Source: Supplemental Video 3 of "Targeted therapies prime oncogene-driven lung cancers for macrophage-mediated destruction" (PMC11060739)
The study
The authors culture human lung cancer cells carrying driver mutations together with primary human macrophages, add targeted drugs and/or antibodies against macrophage checkpoints such as CD47, and follow the cancer cells over days.

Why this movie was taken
It is one of four long-term coculture movies (vehicle, gefitinib alone, anti-CD47 alone, both together). This one is anti-CD47 as a single agent (the paper gives clone B6H12, 10 µg/mL, for these assays). The cancer cells are PC9, an EGFR mutant human line stably expressing GFP (green). The macrophages, grown from human blood monocytes with M-CSF, are present but unlabelled, so they are not seen directly. Only the GFP channel is shown, as a single whole-well view (2.86 x 2.87 mm printed on the frame). One image every 4 h; printed clock from 0d 0h to 8d 8h. Scale bar 1.0 mm.

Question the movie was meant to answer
How do the amount and distribution of GFP+ cancer cells in the well change over about 8 days with macrophages and anti-CD47 alone?

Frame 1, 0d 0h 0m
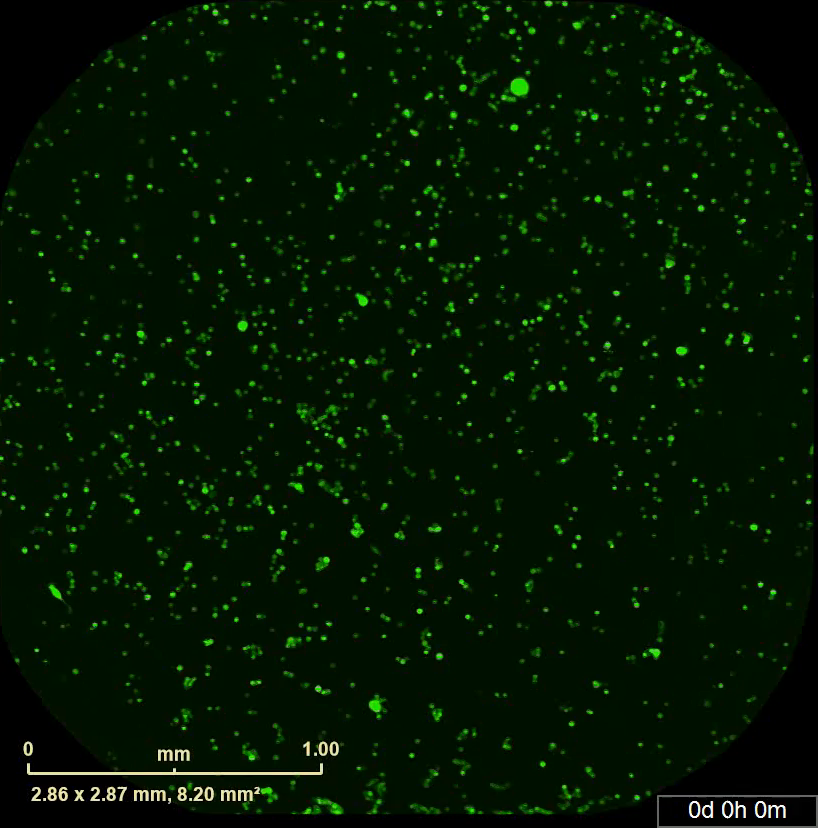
The well sets the growth of EGFR-mutant PC9 cancer cells against their removal by primary human macrophages. In PC9, mutant EGFR drives proliferation and survival largely through the MAPK and AKT pathways, and with no gefitinib here that drive should be intact. CD47 on cancer cells normally engages SIRPα on macrophages, which recruits SHP-1 and SHP-2 phosphatases and restrains engulfment. B6H12 blocks this contact, and its Fc portion may also give some pro-phagocytic signal through macrophage Fc receptors. The experiment asks whether lifting this brake is enough on its own, or whether division outpaces killing. GFP reports the balance: division and spreading add signal, while death or digestion removes it.

At the start, the PC9 cells are sparse and probably recently seeded. Most are small, rounded single cells or pairs, with a few loose clusters and little of the flattened shape of well-spread epithelial cells. They are scattered across the whole well, somewhat unevenly, with much GFP-free space between them. That space may hold unlabelled macrophages, so it is not necessarily empty. The few very bright bodies, much larger than a cell, are probably clumps or debris. Contact or engulfment cannot be judged from GFP alone, and one frame shows neither growth nor loss.

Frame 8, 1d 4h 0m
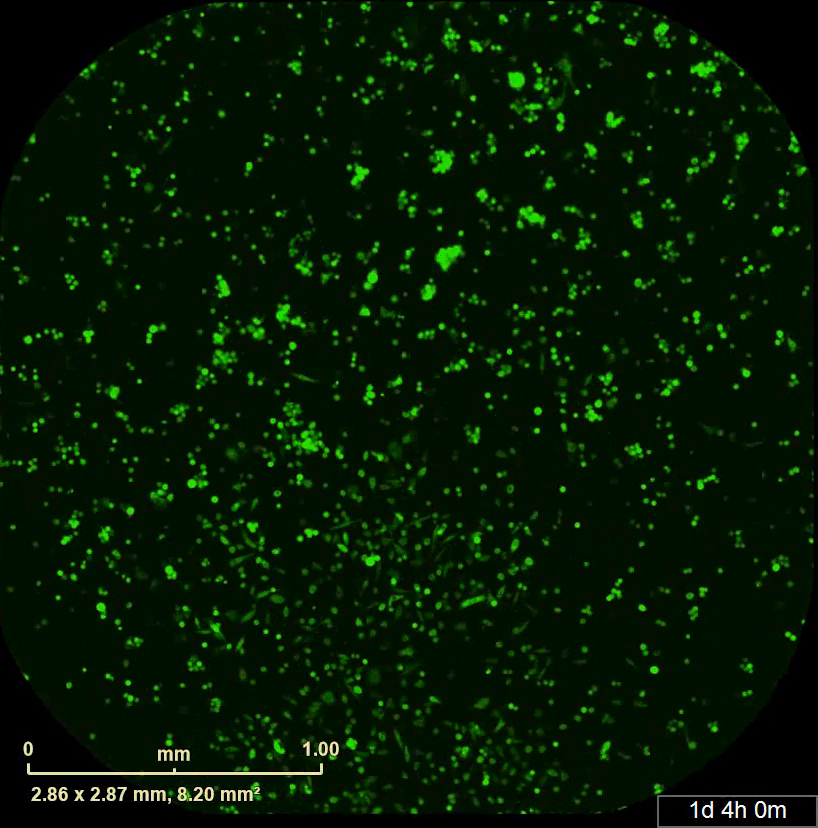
Over the first day the PC9 cells sort into two states: most stay round and gather into clumps, while a patch in the lower-central well attaches and spreads. The clumps are already forming by about 8 to 16 h and tighten afterwards, as scattered singles become grape-like groups. That is too fast for division alone, since PC9 typically doubles in roughly a day, so cells are probably being brought together. PC9's own cadherin adhesion is unlikely to be enough, because in the vehicle coculture of the same study the cells spread across the whole well by this time and clump little. Crosslinking by the bivalent antibody is possible, although soluble B6H12 aggregated neither red cells nor leukaemia cells appreciably in other work (PMC5945676). Unseen macrophages holding several targets each, once CD47 is blocked, would fit well, but they cannot be seen here.

In the lower-central patch, cells turn elongated and dimmer from about 12 to 16 h, as expected when integrin-based attachment flattens the cell and spreads its GFP over more area. Macrophages may be sparser there, leaving these cells to behave as they do without antibody, but this is a guess.

GFP-covered area rises by about 60%, with no broad clearance, so CD47 blockade has not produced obvious net killing yet. Individual engulfments could still be hidden, because a freshly swallowed cell keeps its GFP.

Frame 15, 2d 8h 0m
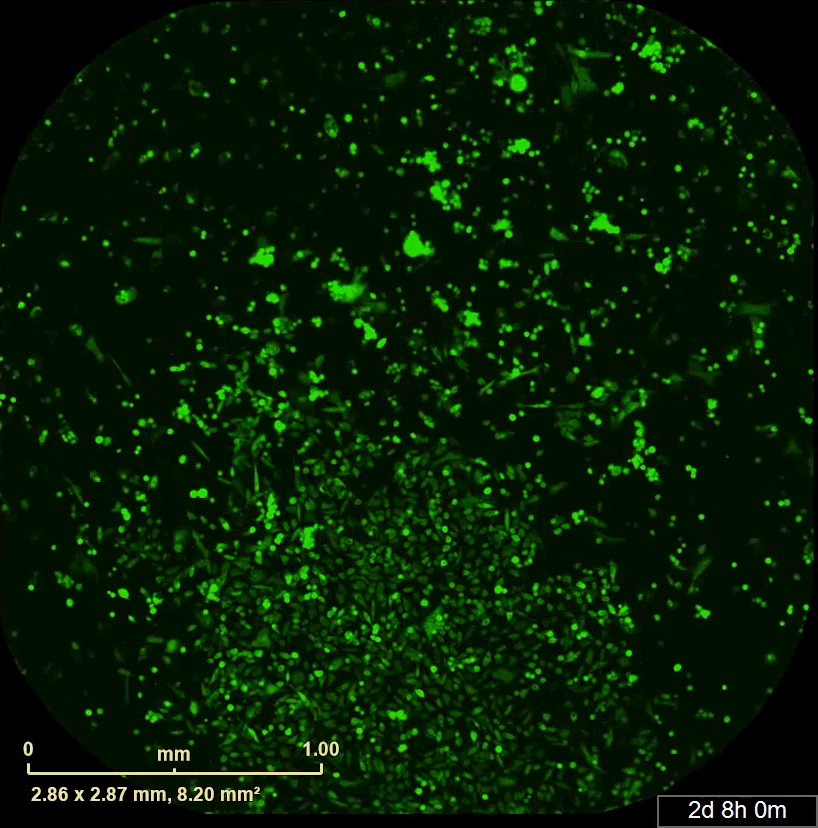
The PC9 population is now splitting by location: the attached cells in the lower-central well build a dense sheet, while rounded cells above and to the sides gain little ground. The patch fills in steadily, most clearly from about 1d 16h, and its upper edge advances as elongated cells appear among the neighbouring round ones. Division on intact EGFR signalling probably drives this, helped by migration and by round cells attaching late. Anti-CD47 alone is therefore not containing growth here.

Elsewhere the balance looks different. Scattered round cells thin out, especially in the upper left, and several clumps become more compact instead of spreading. Engulfment, death or movement into clumps could each explain the loss. A few large, dim bodies there hold brighter spots, possibly macrophages with ingested PC9 material, though spread cancer cells could look similar. Local differences in macrophage density remain a plausible cause of the split, but it could also reflect uneven seeding or attachment.

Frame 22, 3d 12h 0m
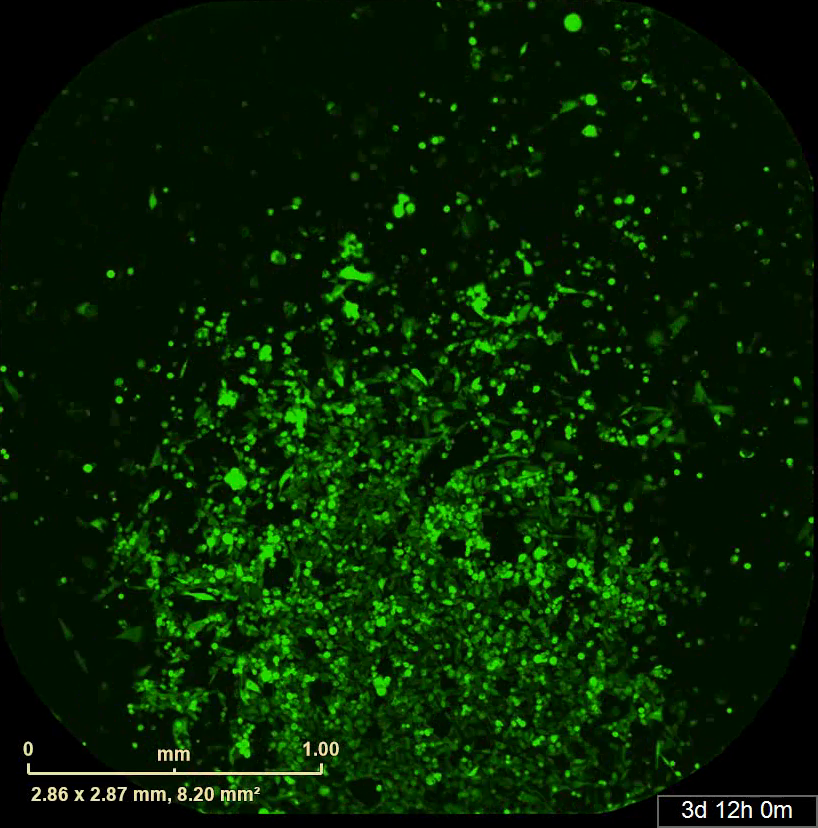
The PC9 population is now both expanding and being lost, depending on where the cells sit. The attached sheet in the lower-central well thickens and pushes upward and outward, so division probably still outpaces removal there, as expected with uninhibited EGFR signalling. Outside it, scattered cells and clumps keep disappearing. The upper left empties steadily and by about 3d 8h to 3d 12h is nearly bare, with mainly faint bodies left. Macrophage engulfment and digestion fits this loss. Unaided death is less likely, because PC9 cells fill the same ground in the vehicle coculture, and B6H12 generally has to be immobilized to kill cells directly (PMC5945676). Some cells could still have shifted into the sheet.

The sheet itself is changing too, with GFP-free gaps of two kinds. The pair near its upper edge are patches of ground still bare when the edge passed them: PC9 cells close around them from about 2d 16h to 3d 4h without filling them. Deeper in, true openings appear from about 3d 4h, where a space of ordinary intercellular size widens to roughly 0.1 mm. Bright, round cells gather around both kinds. Macrophages may be holding the first and clearing the second, the first hint that the dense sheet is not exempt. Crowded cells pulling together would also leave gaps, and the rounding could be mitosis, detachment or death.

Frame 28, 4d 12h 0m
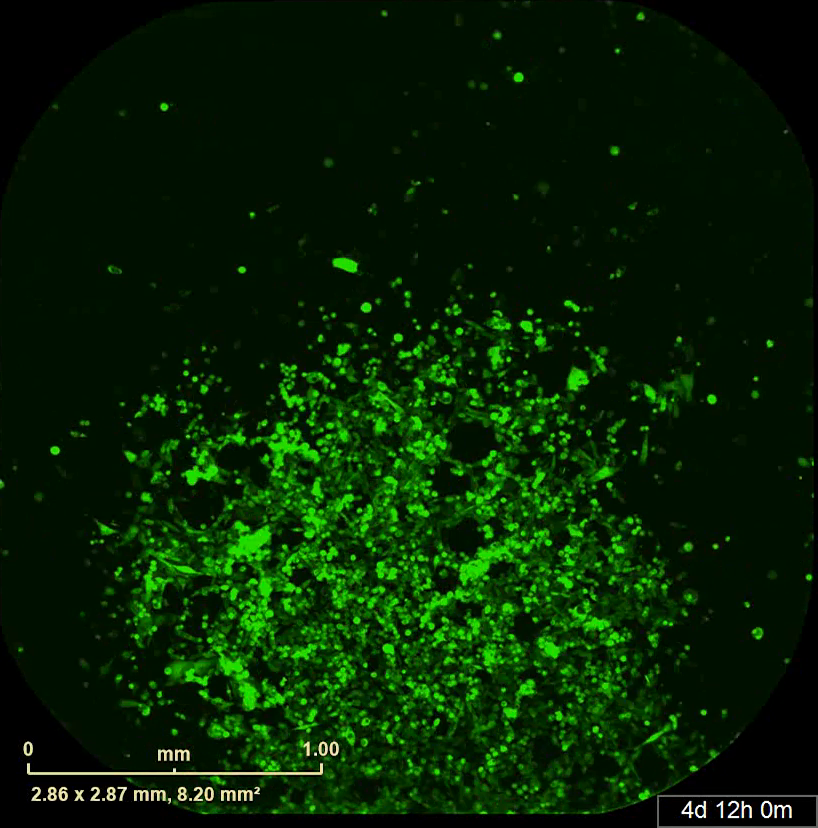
The PC9 sheet has stopped advancing and is consolidating, while removal outside it nears completion. Its footprint peaks at about 2.4 mm² around 4d 0h. Scattered cells and small clumps above the sheet fade or vanish over successive frames, and by about 4d 4h to 4d 8h few are left. The sheet's upper fringe is lost too, leaving a sharper, lower border. Isolated cells and edges offer macrophages the most access per target, so engulfment under CD47 blockade would fit. Fringe cells being pulled into the sheet remain possible; spontaneous death fits less well, since PC9 cells keep filling this ground in the vehicle coculture.

Inside the sheet, dim, flattened cells give way to crowded, bright, round ones, and clumps on its left side enlarge and merge. Continued division in limited space probably contributes, but detachment or early death would also round cells up. The upper gap becomes rounder by 3d 16h and then persists with little growth. Macrophages could be holding that space, or the sheet may have pulled back under tension; steady clearing from this gap looks less likely. The dense core still resists anti-CD47 alone.

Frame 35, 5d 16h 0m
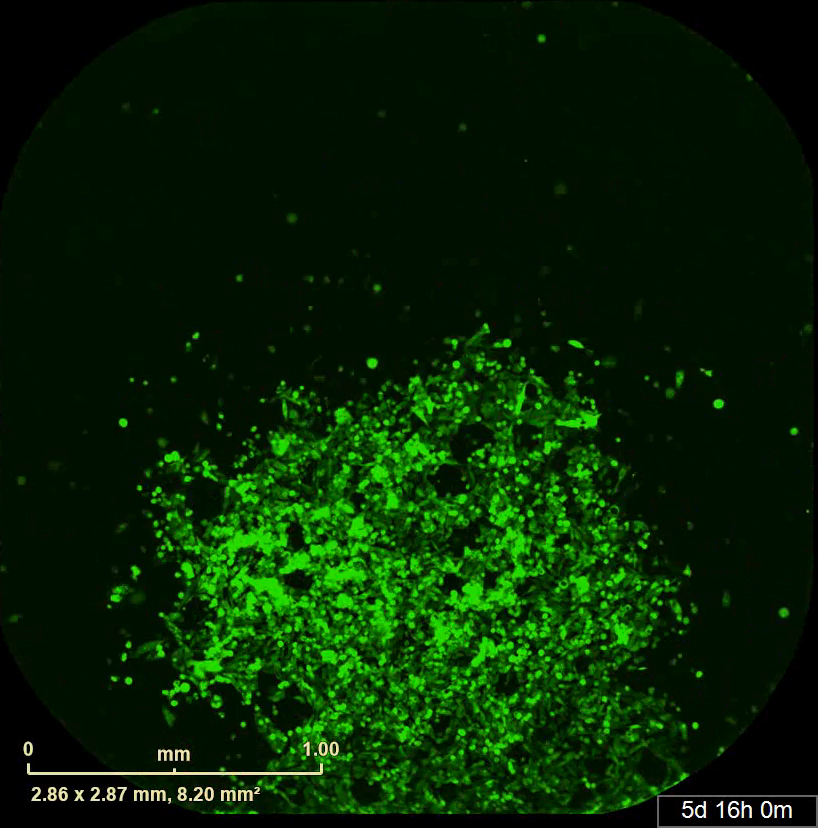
The PC9 sheet is becoming denser while its footprint shrinks, so growth or crowding inside now coexists with loss at the margins. Its left and upper-left borders move inward, and the clump at its lower-left edge gathers until about 5d 0h, then breaks up and leaves bare space. Peripheral removal by macrophages with CD47 blocked would explain this, although adhesion and contractility could also draw the sheet inward and raise its GFP density without new cells. Beyond it, few cells remain.

Inside, bright round cells pack and merge into broad clusters, probably reflecting continued EGFR-driven division with piling up. The paired upper gaps persist, but the one below them narrows and partly fills after 5d 0h. Two small gaps that open on the left by 4d 16h stay small. Local openings are therefore not becoming spreading zones of clearance. If macrophages occupy them, their killing is being locally contained or offset by PC9 division and movement, and anti-CD47 alone still leaves the core intact.

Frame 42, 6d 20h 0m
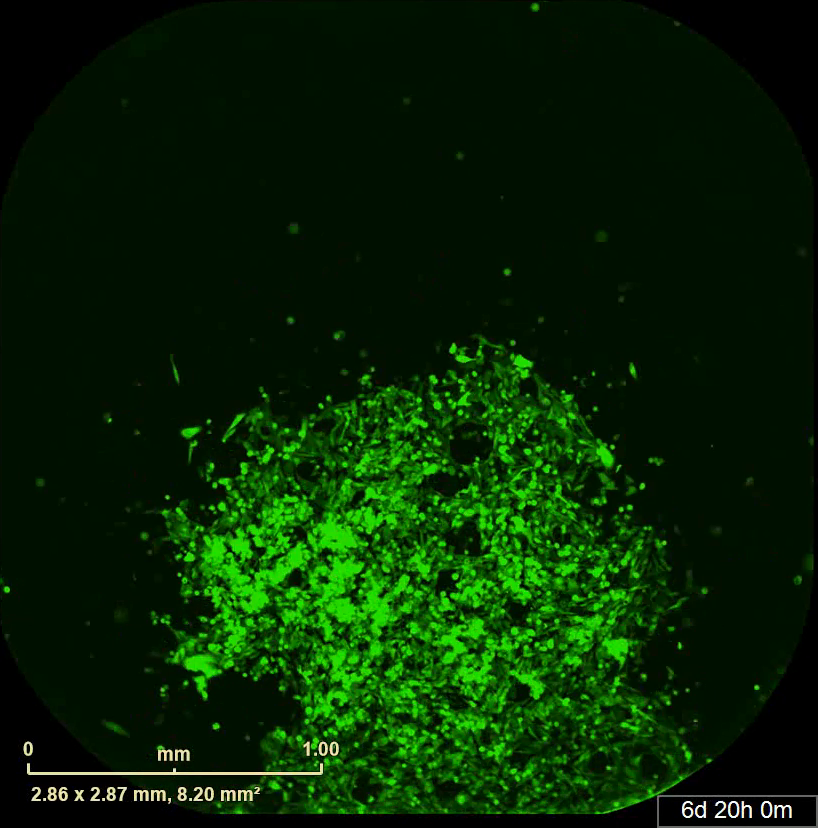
The PC9 population is near a standoff: the core packs more densely and total GFP still creeps up by about 6%, while the exposed left flank erodes further. At the lower left, cells along the upper side of the bare notch pull into a taut strap about 0.2 mm long by 6d 4h, which collapses into a compact bright clump by 6d 12h. The few cells on the notch's outer side disappear over the same period, opening it outward. Stretching and then recoil of the strap points to contraction of a weakly anchored edge, though macrophage removal with CD47 blocked could account for the vanished outer cells.

On the left of the core, bright clusters merge and the two small gaps narrow, consistent with continued EGFR-driven division and piling up. Elongated cells line the upper and right margins, so viable, attached PC9 cells persist even at the exposed border.

The larger gap I described as filling reopens by 5d 20h and is partly refilled by 6d 8h, so its closure was not lasting. Round GFP+ bodies, a few of which were already entering the uppermost gap, become most numerous there at 6d 0h. They then dwindle and dim until only faint remnants are left at 6d 20h. This fading is what digestion inside unlabelled macrophages would give, although loose cells dying or leaving would look similar. The turnover still does not spread into clearance under anti-CD47 alone.

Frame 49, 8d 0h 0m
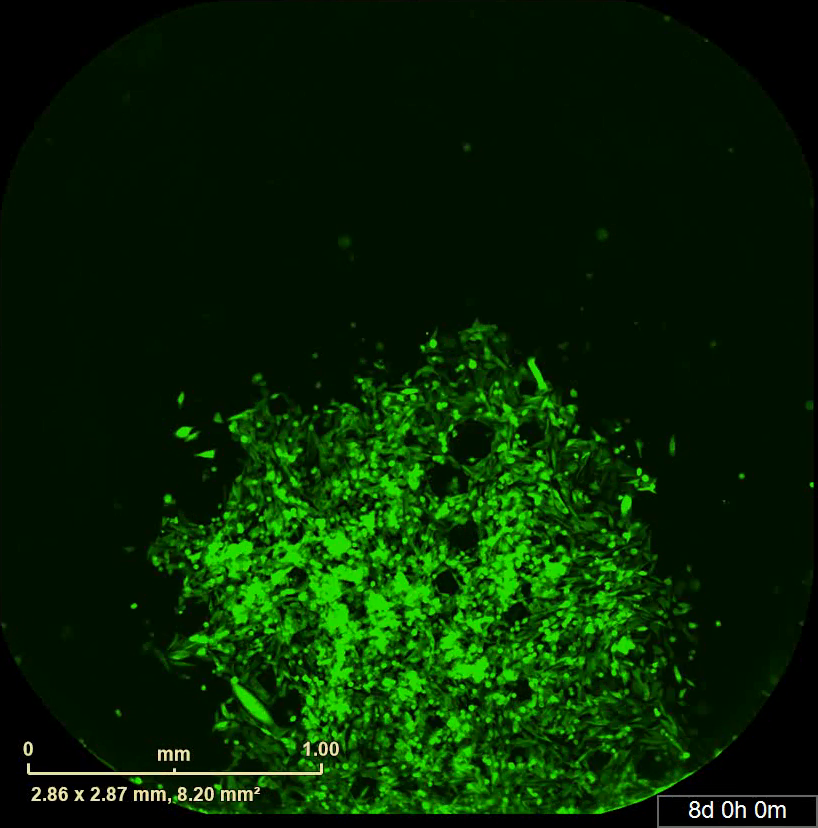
The PC9 sheet persists and reorganises near a steady state, with cell tension shaping it as visibly as cell loss. Total GFP is almost flat for the first time, while the footprint regrows by about 4% as elongated cells spread from the margins. At the lower-left notch, the bright clump pulls out again from about 7d 0h into a smooth spindle, roughly 0.2 mm long and 0.045 mm wide by 8d 0h, which shifts about 0.2 mm into the notch and turns. It is far too large for an ordinary PC9 cell, so it is probably a multicellular cord pulled between attachments. A similar rod forms among crowded PC9 cells in the vehicle coculture, so this behaviour does not depend on anti-CD47. At the upper-right margin a compact bright body also lengthens into a smaller rod. This strengthens contraction as a partial cause of the erosion I described at the notch. Elongated cells partly reoccupy it, so its loss is not one-way.

Inside, the partly refilled gap reopens and rounds by about 7d 4h, and the one below it rounds later. Curved cells line these openings, as tension would produce, though macrophages could still occupy them. Bright clusters on the far left thin while central ones remain, perhaps through respreading, death or engulfment. With mutant EGFR uninhibited, ongoing division probably offsets losses; anti-CD47 alone leaves a large, viable PC9 population after eight days.

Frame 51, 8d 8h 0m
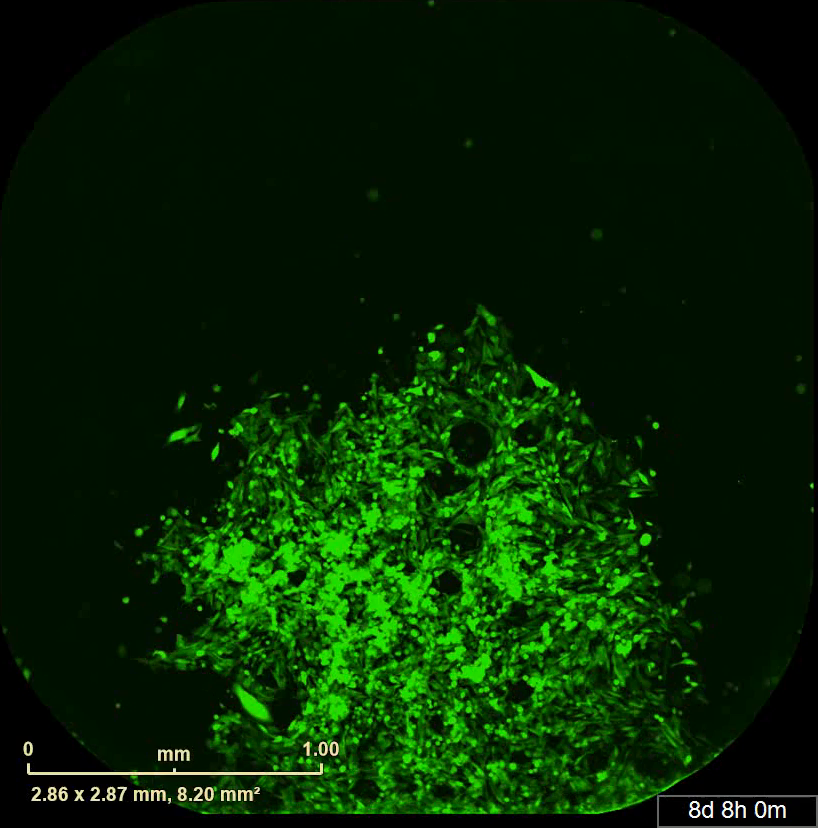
The PC9 sheet ends the movie alive and still remodelling, with no collapse under anti-CD47 alone. Elongated cells push a little further out at the upper tip and along the notch's upper edge, so attached PC9 cells still migrate or spread into bare substrate. The spindle in the notch shortens to about 0.15 mm and broadens, and the rod at the upper-right margin becomes a wedge. Both changes fit cords recoiling as an attachment weakens, or their cells respreading.

The uppermost gap stays round. The next one down narrows from its edges, while faint, thin cell processes cross the third. A dense cluster remains on the far left, so the thinning I noted there was not steady loss.

Over eight days, scattered PC9 cells were largely lost while one dense colony endured. In the vehicle coculture PC9 cells instead covered the whole well, with more than twice the GFP-covered area at the end, so the clearance outside the colony probably depends on the antibody, though each condition is a single well. Macrophage engulfment is the likeliest route, while division on intact EGFR signalling likely sustained the colony. GFP alone still cannot separate killing from detachment or contraction.

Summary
PC9 cells divide on mutant EGFR signalling, uninhibited here, while macrophages can engulf them more readily once anti-CD47 blocks the CD47–SIRPα brake. GFP reports only the net balance.

The cells began sparse, round and scattered across the well (0d 0h). Over the first day most stayed round and clumped, while a lower-central patch attached and spread. By 2d 8h this patch was a dense sheet, probably through division, migration and late attachment. Cells elsewhere then disappeared: the upper left was nearly bare by about 3d 8h to 3d 12h, and few cells remained above the sheet by 4d 8h. Macrophage engulfment is the likeliest cause, because cells fill this ground in the vehicle coculture; movement into the sheet could contribute.

The sheet's footprint peaked near 4d 0h at about 2.4 mm², then shrank about 10% by 6d 20h as its left flank retreated and its core packed more densely. Gaps were enclosed or opened, filled and reopened without spreading. After 7d total GFP was almost flat, cords and rounded gaps suggested tension, and elongated cells re-entered bare ground. At 8d 8h a large, apparently viable colony remained.

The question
GFP+ PC9 cells rose from sparse singles to a dense colony, while their distribution collapsed from the whole well to its lower-central part. GFP-covered area went from about 7% to 23% by 4d 0h and then stayed there. Frames 0d 0h and 2d 8h show growth alongside scattered cells; 4d 12h shows the outside largely cleared; 6d 20h and 8d 8h show the colony persisting, with denser GFP but a smaller footprint than at 4d 12h.

The movie answers the descriptive question clearly: with macrophages and anti-CD47 alone, the cancer cells were partly cleared but not eliminated. The companion wells bracket this. With vehicle, cells spread over the whole well and covered about 56% of the imaged field by 8d 8h; with gefitinib alone, a dim, scattered population persisted; with gefitinib plus anti-CD47, almost no GFP was left by 4d 12h. The antibody therefore probably restricts and clears PC9 cells, and EGFR inhibition probably removes the growth that lets a colony escape. Each condition is a single well, GFP piles up in crowded layers, so cell number is uncertain, and engulfment is not seen directly.

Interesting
Survival depended on place. Cells in the patch that spread early persisted, while most round, clumped cells were lost. Rounding and clumping were far weaker in the vehicle and gefitinib wells, so the surviving patch looks like the place where cells behaved as if untreated. Macrophages may have been sparser there, or dense, attached neighbours may protect cells. The pattern is clear, the cause uncertain. Label macrophages, vary local PC9 density, and add antibody without macrophages to test crosslinking.

The uppermost gap in the sheet, roughly 0.10 to 0.14 mm across, was never cleared of a dense sheet: it was bare ground that PC9 cells closed around by about 3d 4h, and it then stayed in nearly the same place to 8d 8h. Round GFP+ bodies collected in it, most at 6d 0h, and had mostly faded by 6d 20h. Round gaps of this size were not found in the vehicle sheet. Macrophages holding the space and digesting cells would explain this, while tension could round its border; I favour macrophages only moderately. Image macrophage markers and actin, then deplete macrophages or inhibit myosin II.

At the lower-left notch, cells pulled into a strap about 0.2 mm long by 6d 4h, recoiled into a clump by 6d 12h, stretched again into a spindle about 0.2 mm long by 8d 0h, and shortened by 8d 8h. It is probably a contractile multicellular cord, though a detached fold of sheet is possible; confidence is moderate. A similar rod in the vehicle well suggests that it does not need anti-CD47. Nuclear labelling would count its cells, and laser cutting or myosin inhibition would test tension.

